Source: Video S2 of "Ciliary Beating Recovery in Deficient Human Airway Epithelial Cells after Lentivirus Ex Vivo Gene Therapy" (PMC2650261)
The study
The authors work with cultured human airway epithelial cells from nasal biopsies, including those of a patient with Primary Ciliary Dyskinesia who carries two different DNAI1 mutations. DNAI1 encodes an intermediate chain of the outer dynein arm, part of the motor of cilia. Before treatment, the patient's cilia were about 6 µm long and immotile. The authors use a SIV-based lentiviral vector to add a DNAI1 cDNA and examine the cilia.

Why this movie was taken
It shows the patient's DNAI1-mutated cells after transduction with the pK-DNAI1 vector (intact DNAI1 cDNA, modified Kozak sequence, no tag). Cells were infected one day after biopsy, then cultured until they formed ciliated vesicles in suspension. A companion movie shows patient cells given a GFP vector. Single panel, greyscale transmitted light, with no fluorescent marker. High-speed camera, 500 frames per second (2 ms per frame), 200 frames, about 400 ms in all. No clock or scale bar is visible in the first and last frames; the exact culture day and objective for this file are not stated.

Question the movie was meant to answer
What do the cilia of these treated cells do during the recording, do they move or not, and where?

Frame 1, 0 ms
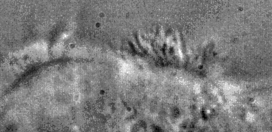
These are airway epithelial cells at the outer edge of a vesicle grown in suspension, where the apical, ciliated surfaces face the medium. One multiciliated cell, or perhaps two neighbours, carries a dense tuft of cilia seen in profile, with a sparser group beside it. A fainter projection further along the curved epithelial edge may be another ciliary bundle, out of focus.

Each motile cilium normally contains nine doublet microtubules around a central pair. Outer dynein arms use ATP to slide neighbouring doublets, and structural links turn the sliding into bending; in healthy airway cilia this gives roughly 10 or more beats per second, and outer arms contribute much of the speed. DNAI1 helps assemble and anchor those arms, so its loss leaves the axoneme built but poorly powered. The patient's cilia were immotile before treatment, and the recording asks whether the added DNAI1 restores beating, and in which cells.

The tuft shows that ciliogenesis has gone ahead: individual shafts stand up from the apical surface, some straight, some gently curved and fanned in different directions. That curvature could be a phase of a beat or the resting shape of a passive cilium, so one frame cannot tell. Nor does anything here mark which cells were transduced.

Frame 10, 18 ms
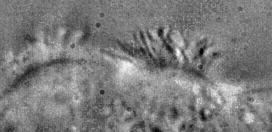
The cilia are moving: within 18 ms those of the main tuft swing over together, mostly toward the neighbouring bundle. The cilia on that flank go furthest, ending almost flat along the apical surface, while central shafts, jumbled at 0 ms, now slant in parallel. The tips travel while the bases and cell edge hold still, so the shafts are bending or pivoting rather than the vesicle drifting. The sparser group on the far flank swings the same way, its shafts steepening toward the main tuft, so the tilt is shared along the whole ciliated edge.

The fainter projection along the edge also moves, from one slanted streak to several separate prongs, which supports reading it as a second ciliary bundle.

Such fast, collective tilting is probably driven by dynein sliding the doublets, as expected if DNAI1 has restored outer arms. Still, this is one sweep without a return, so beat frequency and stroke type remain unknown, and fluid pushed by active neighbours could be carrying some cilia passively.

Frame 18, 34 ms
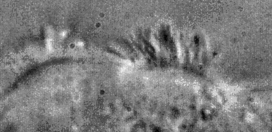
The main tuft has reversed: its cilia now swing back up from the lean reached at 18 ms. They barely move for the first few milliseconds, then rise steadily. By 34 ms the central shafts stand nearly upright, and those that lay almost flat toward the neighbouring bundle have begun to lift off the apical surface. A reversal this soon fits an active beat, in which dyneins on opposite sides of the axoneme probably take turns sliding the doublets, and makes steady flow or drift a poor explanation. Passive elastic recoil could still contribute.

The sparser group does not turn at the same moment. It keeps straightening toward the main tuft until about 30 ms, after the centre has already turned near 24 ms, so the fan narrows from that flank. Its cilia therefore run slightly later in the cycle, which could be metachronal delay or imperfect coordination. The out-of-focus bundle also rearranges its prongs, so motion is not confined to one tuft.

The cycle is not yet complete, so neither the frequency nor which sweep is the effective stroke can be settled.

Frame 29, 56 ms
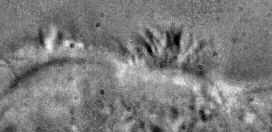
The cilia keep beating, and the main tuft now moves faster than it did in the first sweep. The central shafts continue past upright toward the far flank across the whole 22 ms, their tips travelling about one and a half times as fast as during the swing toward the neighbouring bundle before 18 ms. The outermost cilia on the opposite flank also lift faster than they fell. Isolated mouse tracheal cilia make a faster effective stroke, with the tip held higher, and a slower, lower recovery [PMC6197291]. The present swing, with tall, extended central shafts, may therefore be the effective one. That is tentative, since a side view hides motion through the focal plane.

The sparser group has now reversed too and leans outward, away from the main tuft. On the flank facing the neighbour, one long shaft stays low over the apical surface until about 48 ms, then loses definition, and nearby shafts still slant that way. The tuft therefore opens into a fan, probably because its cilia bend at different phases; uneven dynein restoration is another possibility.

The out-of-focus bundle shifts only modestly. A full period is still not established.

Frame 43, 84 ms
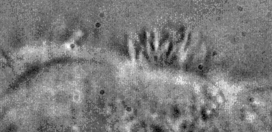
The lagging cilia on the flank facing the neighbouring bundle now make their own return, finishing what the central shafts began earlier. They are still slanted low at 66 ms, rise through 70-74 ms, and stand nearly upright by 80-84 ms. The order, centre first and this flank later, fits a phase delay across the tuft and weakens the idea that these cilia are simply unpowered.

Central shafts lean progressively toward the far flank, some curving along their length by 80 ms, as expected if dyneins bend the axoneme rather than tilt a rigid rod. Between 80 and 84 ms the sparser far-flank cilia become steeper, possibly starting another reversal.

In the out-of-focus bundle, one upright streak fades while another, from a separate base, rises toward the main tuft, so its cilia are also out of phase.

No second collective sweep has followed the one that reached its end near 18 ms. If that sweep marks each cycle, the period exceeds about 66 ms, or less than 15 beats per second.

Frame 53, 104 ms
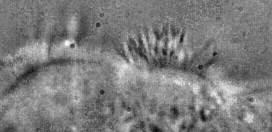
The main tuft is reversing again, and its cilia begin a second swing toward the neighbouring bundle. Shafts just inside that flank tilt first, by 88-90 ms, while those nearer the far flank still lean the other way, so the tuft briefly splits into a V. The flank cilia follow from about 94 ms, and the far-side shafts become more upright by 104 ms. This staggered repeat strengthens the case for self-sustained dynein-driven beating, since a single elastic recoil would die away. The stagger probably reflects phase delays between cilia.

The sparser far-flank group swings outward and lower instead, so the reversal suggested at 84 ms was not sustained. The out-of-focus bundle straightens from its lean toward the main tuft, and another streak appears beside it.

None of the main tuft's cilia has yet reached the near-flat position of 18 ms. If this is the same stroke, the period exceeds about 86 ms, below roughly 12 beats per second.

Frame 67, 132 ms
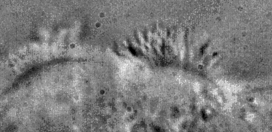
The main tuft is completing its second sweep and comes back close to its starting arrangement, giving the first estimate of a full beat. Cilia on the flank facing the neighbouring bundle swing down steadily from 104 ms, lie low over the apical surface by 118-122 ms and are still low at 132 ms, while the central tips are still drifting the same way. The arrangement at 132 ms resembles that at the start of the recording, so the period is roughly 130 ms, about 8 beats per second, although this rests on one cycle.

Central shafts tilt less than their flank neighbours and reach less high than at 84 ms. A lower path fits the idea that this sweep is the recovery, but it is not yet firm.

The sparser far-flank cilia separate, then steepen toward the tuft by 128-132 ms. The out-of-focus bundle goes from a slanted streak to several prongs, much as between 0 and 18 ms and about 120 ms later, consistent with a similar rhythm. Repeated cycling fits dynein-powered beating, probably through restored outer arms, though the movie cannot show the arms themselves.

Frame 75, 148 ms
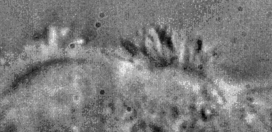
The main tuft turns round and begins its second return, again unevenly. The central tips stop drifting toward the neighbouring bundle near 140 ms. Shafts between the centre and the flank facing that bundle then rise and draw together, so the separate shafts at 132 ms become a few compact groups by 142-148 ms. The outermost flank cilia lift only slightly, some still lying along the apical surface, which leaves a gap between the two groups. The arrangement at 148 ms resembles that near 18-20 ms, when the same flank was also lowest as the centre turned, so the lag looks like a repeated feature of the beat rather than a one-off. Some central shafts still lean toward the neighbour; grouped tips could reflect hydrodynamic coupling or simply overlap in side view.

The sparser far-flank cilia swing from an outward lean to upright, toward the tuft, as they did around 34 ms.

In the out-of-focus bundle one cilium or cluster stands up while its neighbour, nearer the main tuft, swings down low by 146-148 ms, so the second bundle is also still beating, with its own internal phase differences.

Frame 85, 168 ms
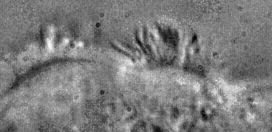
The return now spreads from the centre to the flank facing the neighbouring bundle. The central shafts keep moving toward the far flank. The outermost flank cilia, pressed along the apical surface until about 150 ms, emerge as separate low shafts by 158-162 ms and have lifted a little by 168 ms. Shafts just inside them stay slanted, so the tuft opens into a fan.

The same fan, with a low outer shaft and a compact upright centre, appeared near 44-46 ms, giving a period of about 122-124 ms, or 8 beats per second. Since the late lifting of this flank recurs at the same point, it is probably part of these cilia's normal cycle rather than a failed stroke. The repeat also favours self-sustained, dynein-driven bending over passive recoil.

The far-flank group keeps gathering toward the main tuft until about 160 ms, some 20 ms after the centre turned, so it follows with a delay. In the out-of-focus bundle one shaft stays upright while its neighbour sinks, much as around 46-56 ms, so motion continues there with a similar rhythm.

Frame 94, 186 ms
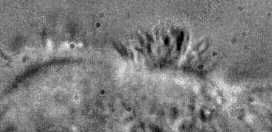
The central cilia continue their return without pause, bending toward the far flank while their neighbours on the other side stay tilted. At 168 ms the central shafts still lean slightly toward the neighbouring bundle; they pass upright by about 176 ms and lean the other way by 180-186 ms, with an adjacent shaft visibly curved. The tuft held much the same arrangement near 68 ms, so the period is again close to 120 ms. As in the previous cycle, the tips travel faster and reach higher in this direction than in the swing toward the neighbour, which supports reading it as the effective stroke.

On the flank facing the neighbouring bundle, low cilia rise until about 180 ms, then a slanted shaft stands out low at the same edge by 184-186 ms. One did so near 62-66 ms too, so these are probably successive cilia of one row lifting in turn, or coming into focus, rather than a new outward beat.

The sparser far-flank group swings outward, widening the fan. In the out-of-focus bundle, the upright shaft tilts away from the main tuft by 174-176 ms, then shortens and fades, about 110 ms after it last did so, probably bending low or out of the focal plane.

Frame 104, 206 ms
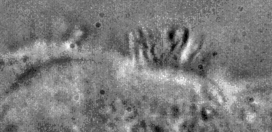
The cilia on the flank facing the neighbouring bundle complete their return. The outermost shaft, still low and slanted at 186 ms, rises steadily through 190-196 ms and stands nearly upright by 200-206 ms. As in the first return, this flank reaches upright after the centre has passed it. It last held this posture at 80-84 ms, so its full cycle is about 122 ms, 8 beats per second, in step with the centre. The late-rising flank and the earlier-rising centre therefore share one rhythm, though overlapping cilia could still mislead.

Central shafts lean further toward the far flank, and one bends along its length by 206 ms, while shafts inside the near flank still slant the other way, so the tuft stays split. The sparser far-flank cilia lose definition, probably leaving focus.

In the out-of-focus bundle, the upright streak fades as another rises toward the main tuft, repeating the pattern at 84 ms. A similar rhythm there suggests active beating rather than passive drag.

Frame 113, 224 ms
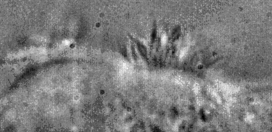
The main tuft is starting a third swing toward the neighbouring bundle, so the dynein-driven cycle is still repeating. Cilia on that flank are upright at 206-208 ms, begin to tilt by 212 ms and slant clearly by 220-224 ms. Shafts further in stay upright, or become so, which opens a gap between flank and centre. The central cilia bent toward the far flank at 206 ms lose much of that lean over the same interval.

Much the same arrangement occurred near 104 ms. Then, as now, the sparser far-flank cilia went low and outward (one shaft is distinct from about 218 ms), and the out-of-focus bundle straightened from its lean toward the main tuft while another streak appeared further along. Agreement among all three groups supports a period near 120 ms, about 8 beats per second. The order differs, however: the outer flank cilia now lead, so phase relations probably vary between beats.

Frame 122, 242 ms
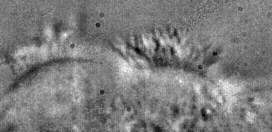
The main tuft carries its third swing through, with the outer flank leading and the centre following. Cilia facing the neighbouring bundle tilt steadily from 224 ms, and the outermost are low over the apical surface by 236-242 ms. The tuft was at the same stage near 112-118 ms, so the beat again takes about 125-130 ms, 8 per second. No turnaround is visible yet.

The tall central clusters separate into several shafts that reach less high and slant slightly toward the neighbour, so they probably bend with the sweep, partly through the focal plane. This low path also marked the second sweep. Together with tip speeds no higher than in the opposite swing, it favours reading this direction as the recovery stroke, though the asymmetry is modest.

The sparser far-flank cilia gather into a denser, steeper group by 240-242 ms. The out-of-focus bundle again goes from a low slanted streak to separate upright prongs. Such recurrence favours sustained dynein-driven beating in both bundles.

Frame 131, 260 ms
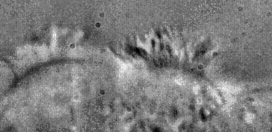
The third sweep is still passing through the main tuft, and no part of it has clearly turned round. The tall central shafts keep tilting toward the neighbouring bundle until 260 ms. On the flank facing that bundle, the thin outer cilia reach their low position by about 248 ms and then lose definition. This leaves a thicker group just inside, drawn into a low arch by 256-260 ms, as expected if dyneins bend the axoneme along its length. A thin shaft lies nearly flat on the apical surface at 260 ms, as some did at the end of the second sweep.

The sparser far-flank cilia move the same way as the main tuft, from an outward lean to a curve toward it. They made this swing around 110-134 ms, so they too recur at about 125 ms, 8 beats per second. Shared direction alone would allow passive carriage by flow. The groups turn at different moments, however, which fits dynein-driven bending in each.

In the out-of-focus bundle, one shaft again becomes upright, as near 152 ms, while its neighbour leans toward the main tuft.

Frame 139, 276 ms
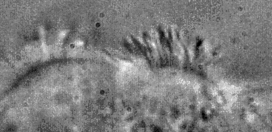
The main tuft begins its third return from the middle outward. Central shafts curve along their length around 266-268 ms, stop tilting toward the neighbouring bundle, and then stand in a nearly parallel slant. The arched shafts just inside the flank facing that bundle stay low until about 268 ms, then straighten and lift quickly by 274-276 ms. The brief hold before the lift fits a switch in which dyneins are pulling, though elastic unbending probably helps. The outermost cilia do not follow yet: a thin low line stays along the apical surface, as at 18 and 148 ms, so it is probably lagging shafts, although the cell border may add to it.

The sparser far-flank cilia narrow and steepen toward the tuft, as they did by 150 ms. In the out-of-focus bundle, the upright shaft tilts away from the main tuft by 274-276 ms, about 100 ms after doing so at 174-176 ms, while another rises beside it. Both bundles therefore keep beating at roughly 8-10 per second, without a single shared phase.

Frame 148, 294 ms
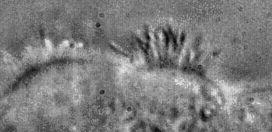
The central cilia carry the third return on. They leave the slant they shared with the flank at 276 ms, become nearly upright by about 288 ms, and those nearest the far flank lean away from the neighbouring bundle by 292-294 ms, opening the tuft into a fan. The same arrangement came at about 172-174 ms and, before that, near 46-54 ms, so the period is about 120-125 ms, 8 beats per second. That regularity fits dynein-driven cycling.

On the flank facing the neighbour, shafts near the centre straighten first, while a lone outer shaft rises gradually off the apical surface and is distinct by 288-294 ms. A late low shaft stood out at the same stage of both earlier returns, so this flank's delay is a regular part of its beat.

The sparser far-flank cilia lose definition, perhaps leaving focus. In the out-of-focus bundle, the tilted shaft fades by 282-284 ms and short prongs replace it, about 100 ms after a similar fade.

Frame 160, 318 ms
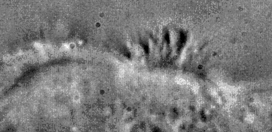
The main tuft is now late in its third return, and its cilia recover in separate groups. Central shafts near the far flank draw together by 302 ms into one compact cluster still slanting toward the neighbouring bundle. The cluster passes upright around 306 ms and leans toward the far flank by 314-318 ms. Moving as a unit probably reflects hydrodynamic coupling between cilia at similar phase, though overlap contributes.

The flank facing the neighbour rises later. Its lone outer shaft lifts until about 302-306 ms, then a low, slanted group appears at the same edge by 314-318 ms. The shaft just inside it stays tilted and seems to shorten, probably curving through the focal plane. The same sequence occurred near 62-66 and 184-186 ms, roughly one period apart each time, so it is better read as successive cilia lifting in turn than as an irregular or interrupted beat.

The sparser far-flank cilia lean outward again. In the out-of-focus bundle, one prong sinks away from the tuft as a streak emerges nearer to it, as at 84 and 206 ms, consistent with roughly 8-9 beats per second.

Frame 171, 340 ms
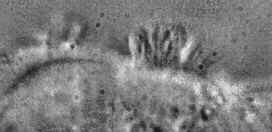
The flank facing the neighbouring bundle now completes its third return, so its late rise again ends in a full upright posture rather than loss of drive. The tilted shaft just inside this flank lengthens and steepens from 322 to 332 ms, which supports the idea that it had curved through the focal plane. The low outermost group disappears by about 336 ms, leaving nearly upright cilia there at 340 ms. This posture last came at 200-206 ms, so this flank's latest cycle took about 135 ms, or 7-8 beats per second, slightly slower than before.

The compact central clusters separate into thinner shafts, some arched near their tips, probably because neighbouring axonemes are bending at different phases. The sparser far-flank cilia swing lower and outward.

In the out-of-focus bundle, a prong grows toward the main tuft and then steepens as another appears further along. The same combination occurred near 104 and 224 ms, so both bundles continue rhythmic beating consistent with dynein drive, at about 8 beats per second.

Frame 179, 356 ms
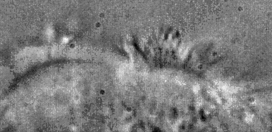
The main tuft starts its fourth swing toward the neighbouring bundle, so the cells keep renewing the beat to near the end of the recording. On the flank facing that bundle, the outermost shaft already leans slightly at 342 ms. The one just inside is upright until about 346-348 ms, then tilts quickly and is strongly slanted by 354-356 ms. Central shafts stay closer to upright, opening a gap as at 224 ms, so the flank leads again. The previous tilt began near 212 ms, making this flank's cycle about 135 ms, or 7-8 beats per second, in line with the slower return.

Some central shafts and the thick one leaning toward the far flank shorten or fade, probably bending through the focal plane. The sparser far-flank cilia blur into a low outward group.

In the out-of-focus bundle, the far prong rises upright while the nearer one sinks to a low streak, again showing internal phase differences. This sustained, staggered rhythm fits dynein drive, though it does not reveal which cells carry the vector.

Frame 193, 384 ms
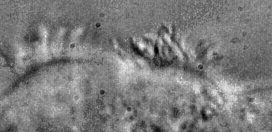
The main tuft carries its fourth swing toward the neighbouring bundle, again with the flank leading and the centre following. The flank cilia tilt steadily from 356 ms, and the outermost slant low over the apical surface by 380-384 ms. Central shafts that fanned out at 356 ms slant toward the neighbour by 374-384 ms, some curving near their tips, as expected when dyneins bend the axoneme.

The flank cilia passed through this low position near 120 and 248 ms and do so again at about 380 ms. The two intervals are 128 and 132 ms, just under 8 beats per second, so this flank's timing is steady to within a few milliseconds.

The sparser far-flank cilia first spread outward as distinct shafts, then blur and draw in closer to the tuft. In the out-of-focus bundle, a short low streak gives way to several prongs by 380-384 ms, as near 18, 132 and 242 ms. Both bundles therefore keep cycling, probably through restored outer arms, although only comparison with the GFP-treated cells can attribute this to DNAI1.

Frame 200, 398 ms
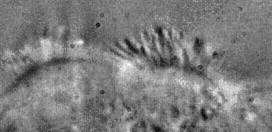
The main tuft is finishing its fourth sweep as the recording ends. On the flank facing the neighbouring bundle, the outermost shaft, still raised at 384 ms, sinks from 388 ms, and several parallel cilia lie low by 394-398 ms, while the arched shaft just inside begins to straighten. The tuft was in a similar state near 262-266 ms, so the last cycle also took about 130 ms, and the beat stays near 8 per second to the end. The jumbled central shafts straighten into a parallel slant, while the far-flank group steepens toward the tuft.

In the out-of-focus bundle, the tall prong bends away from the tuft by 388 ms, and the prongs shorten to stubs by 394 ms, probably bending through focus.

Both visible bundles thus move throughout, over about three cycles. In the companion movie of patient cells given the GFP vector, the cilia hold still for the whole recording. The contrast fits outer arms restored by DNAI1, although arms and transduced cells remain unseen here.

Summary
Airway cilia bend when dynein arms, burning ATP, slide neighbouring axonemal doublets; DNAI1 helps assemble the outer arms. Here, multiciliated cells at a vesicle's edge bear a main tuft, a sparser group on its far flank and an out-of-focus bundle further along. All three move while the cell edge holds still. Faint streaks at the margin of the field, beyond that bundle, also swing and are probably more cilia.

The beat is regular. The main tuft repeats its arrangement about every 126 ms, or 8 beats per second, for about three cycles. Its flank facing the bundle swings low near 120, 248 and 380 ms, lifts off the surface near 40, 164 and 294 ms, and stands upright near 84, 206 and 340 ms. The centre and this flank share one rhythm, although the flank's outer shafts rise later in each return. The far-flank group turns some 10-20 ms after the centre. The centre spends about equal time on each swing. Its swing toward the far flank is slightly faster and reaches higher, and the flank lifts faster than it falls. In isolated tracheal cilia the effective stroke is the faster, higher one [PMC6197291], so the swing toward the far flank is probably effective; this remains tentative in a side view. Central shafts curve along their length, as dynein-driven axonemes should.

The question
The cilia move. The main tuft bends back and forth throughout, and the sparser group and out-of-focus bundle beat with it at similar rates; no clearly immotile group is visible. The 44, 168 and 294 ms frames show one posture recurring, and 84, 206 and 340 ms another. In the companion GFP movie the patient's cilia stand still, with no measurable beat. The answer is therefore clear for this field. About 8 beats per second is somewhat below the means of 10-13 reported for healthy children's nasal cilia [PMC7545929], but the temperature is not stated for this file. Elsewhere, Dnai1 mRNA delivered to knockout mouse nasopharyngeal cells put the protein into cilia and restored beating [PMC12633742], which makes the same explanation plausible here. The movie cannot show outer arms, transduced cells, the treated fraction or useful fluid transport, and it covers one field in each condition.

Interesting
1. Two prongs of the out-of-focus bundle seem to beat at different rates: the far one turns every 101-111 ms (near 50, 161, 262 and 370 ms), the nearer one every 120-128 ms (82, 202 and 330 ms). Outer arms may be restored to different extents in different cells or cilia. Moderate to low confidence, since focus is poor. Film individual cilia in focus, then stain outer-arm proteins such as DNAH5 in the same cells.

2. The far-flank group follows the centre by roughly a tenth of a cycle, as a metachronal delay would. The lag is fairly secure; its cause is not, and different basal-body orientation could contribute. Film from above and map basal-foot orientation by electron microscopy.

3. Which part leads the swing toward the bundle changes: inner shafts near 88 ms, the outer flank near 212 and 346 ms. Coupling between cilia may be loose, as expected if it is mainly hydrodynamic. Moderate to low confidence. Record longer, in healthy cells too, and raise medium viscosity to see whether phase relations stabilise.

